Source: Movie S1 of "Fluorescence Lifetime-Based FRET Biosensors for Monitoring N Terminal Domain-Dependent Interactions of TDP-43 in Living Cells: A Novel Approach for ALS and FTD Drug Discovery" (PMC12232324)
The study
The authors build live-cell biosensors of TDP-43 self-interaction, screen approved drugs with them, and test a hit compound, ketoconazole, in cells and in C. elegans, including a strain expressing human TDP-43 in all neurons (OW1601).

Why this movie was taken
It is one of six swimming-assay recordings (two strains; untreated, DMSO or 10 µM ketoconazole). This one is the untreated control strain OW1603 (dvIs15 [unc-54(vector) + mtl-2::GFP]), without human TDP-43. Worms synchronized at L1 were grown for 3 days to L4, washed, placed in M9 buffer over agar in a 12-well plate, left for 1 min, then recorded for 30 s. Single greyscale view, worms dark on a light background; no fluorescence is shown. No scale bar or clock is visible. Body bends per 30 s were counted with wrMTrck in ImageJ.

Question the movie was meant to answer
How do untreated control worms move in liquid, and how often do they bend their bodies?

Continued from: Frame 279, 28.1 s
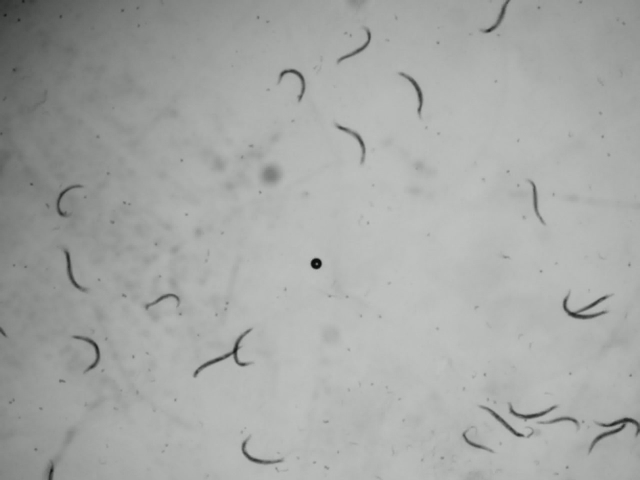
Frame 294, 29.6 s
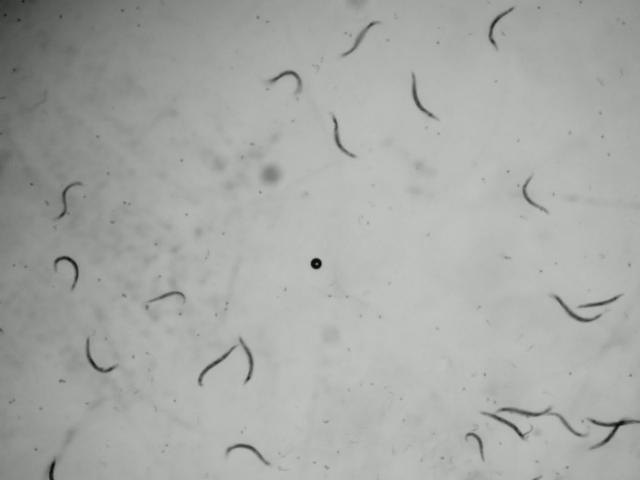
The motor circuit is still producing about one cycle per second near the end of the 30 s assay, so these controls show no obvious fatigue. The lowest left-side worm, the central worm and the bottom worm each return to matching bends in about 0.9 to 1 s, close to their earlier pace. A steady swimmer would therefore make nearly 30 full cycles, or about twice that if each half-stroke is scored.

The upper right swimmer again bends clearly to both sides, taking about 1 s per cycle, so its missing lateral bends were temporary whether it had rolled or paused. The crossed pair separates; the lower animal kept switching its hooked end at about 1.2 s per cycle while overlapping its neighbour.

Deep bending still slows some animals. The uppermost worm at the left edge closes into a ring at 28.3 s, then holds the opposite hook from 28.9 to 29.3 s, probably because handover to the other side was delayed.

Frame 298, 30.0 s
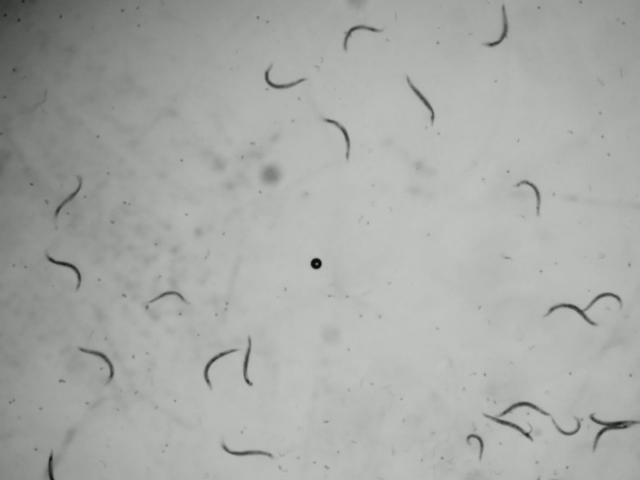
The motor circuits are still handing over from dorsal to ventral muscle, or back, as the recording ends. The second worm from the left in the top group, the upper right swimmer and the lowest left-side worm each replace one C with its opposite in about 0.4 s. That again fits a cycle of about 0.8 to 1 s.

The overlapping right-hand pair shows how each reversal is built. The lower worm's free end straightens by 29.7 s and bends the other way by 29.8 s, while its opposite end keeps the old curve until about 29.9 s. Its neighbour starts an arch at its own free end. If both are swimming forward, they are probably tail to tail, each following its own rhythm despite contact.

Not every control completes a stroke: the worm left of centre only relaxes its hooked end into a shallower arch on the same side. The baseline is therefore vigorous swimming with variable handovers, against which TDP-43 animals must be compared.

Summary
These control worms swim by alternately contracting dorsal and ventral body-wall muscle. In *C. elegans*, cholinergic motor neurons excite one side while GABAergic neurons relax the other, and stretch feedback helps pass the bend along the body. The worms' C-shapes were flipping from side to side by 2.9 s, and at 3.4–3.7 s, 23.3–23.8 s and 29.7–29.9 s new bends began at one end while the other kept the old curve. Steady swimmers reversed in 0.4–0.5 s and stayed near one cycle per second to 30 s, each keeping its own timing.

The rhythm was flexible. Several animals coiled into rings and released (1.9–2.9, 8.1–11.5, 12.6–14.0, 16.9–17.9 s), sometimes on alternate sides. Others lost their lateral bends while looking shorter and darker (6.3, 8.5, 16.5, 17.1, 26.8 s), probably by rolling or tilting. One worm at lower right made isolated one-sided strokes from about 18.2 to 24 s, then visibly alternated again by 25.4 s. These lapses were temporary, and cycle time did not lengthen, so no fatigue was obvious.

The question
Control worms swim vigorously with alternating, travelling C-bends, interrupted by coils, rolls and brief pauses. Across all trackable stretches of isolated worms, the median cycle was about 1.1 s (middle half 1.0–1.4 s, most between 0.8 and 2 s), or roughly 27 full cycles per 30 s, and about twice that if each half-stroke counts. Three worms followed for the whole recording changed sides 54, 48 and 31 times; the slowest was a smaller-looking animal. The median was 1.1, 1.1 and 1.0 s in successive thirds.

Overlaps, rolls and worms leaving the view still limit counting, and tracked stretches are not independent animals. The condition follows from the file list, in which the other five movies cover the remaining conditions. The DMSO-treated control movie, measured the same way, gives about 1.0 s and also contains coils and shortened, darkened swimmers. This movie alone shows nothing about TDP-43 or ketoconazole.

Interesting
1. Coiling is common in controls and slows individual cycles (8.1–14.0, 21.3–23.2 s). Successive rings of one worm formed on opposite sides (5.5, 6.9, 8.1, 9.5 s), so at least some coils look like exaggerated, slow strokes; others could be active turns. I am confident coiling occurs, unsure why. Calcium imaging of motor neurons and muscle on both sides, with coil time scored separately from bend rate, would help.

2. Several swimmers shortened and darkened while lateral bends vanished, the clearest at 26.8 s, where less than half the visible length remained. They probably rolled or tilted, so bends could go uncounted. About 30% of young wild-type adults mix left-right head bends and flips into swimming (PMC12593005), which may be the same behaviour. Confidence is moderate. Two-angle or three-dimensional imaging, compared with wrMTrck counts, would decide.

3. One worm made single strokes to one visible side about 2 s apart, then alternated (18.2–25.4 s). Drive to the opposing muscle may have lapsed, or the worm may have rolled over between strokes; its dark, shortened tip at 12.1 and 23.4 s favours rolling, its full length at 20.5–21.3 s favours a true pause. Confidence in either is low. Following the vulva or another ventral landmark in isolated worms would separate them.

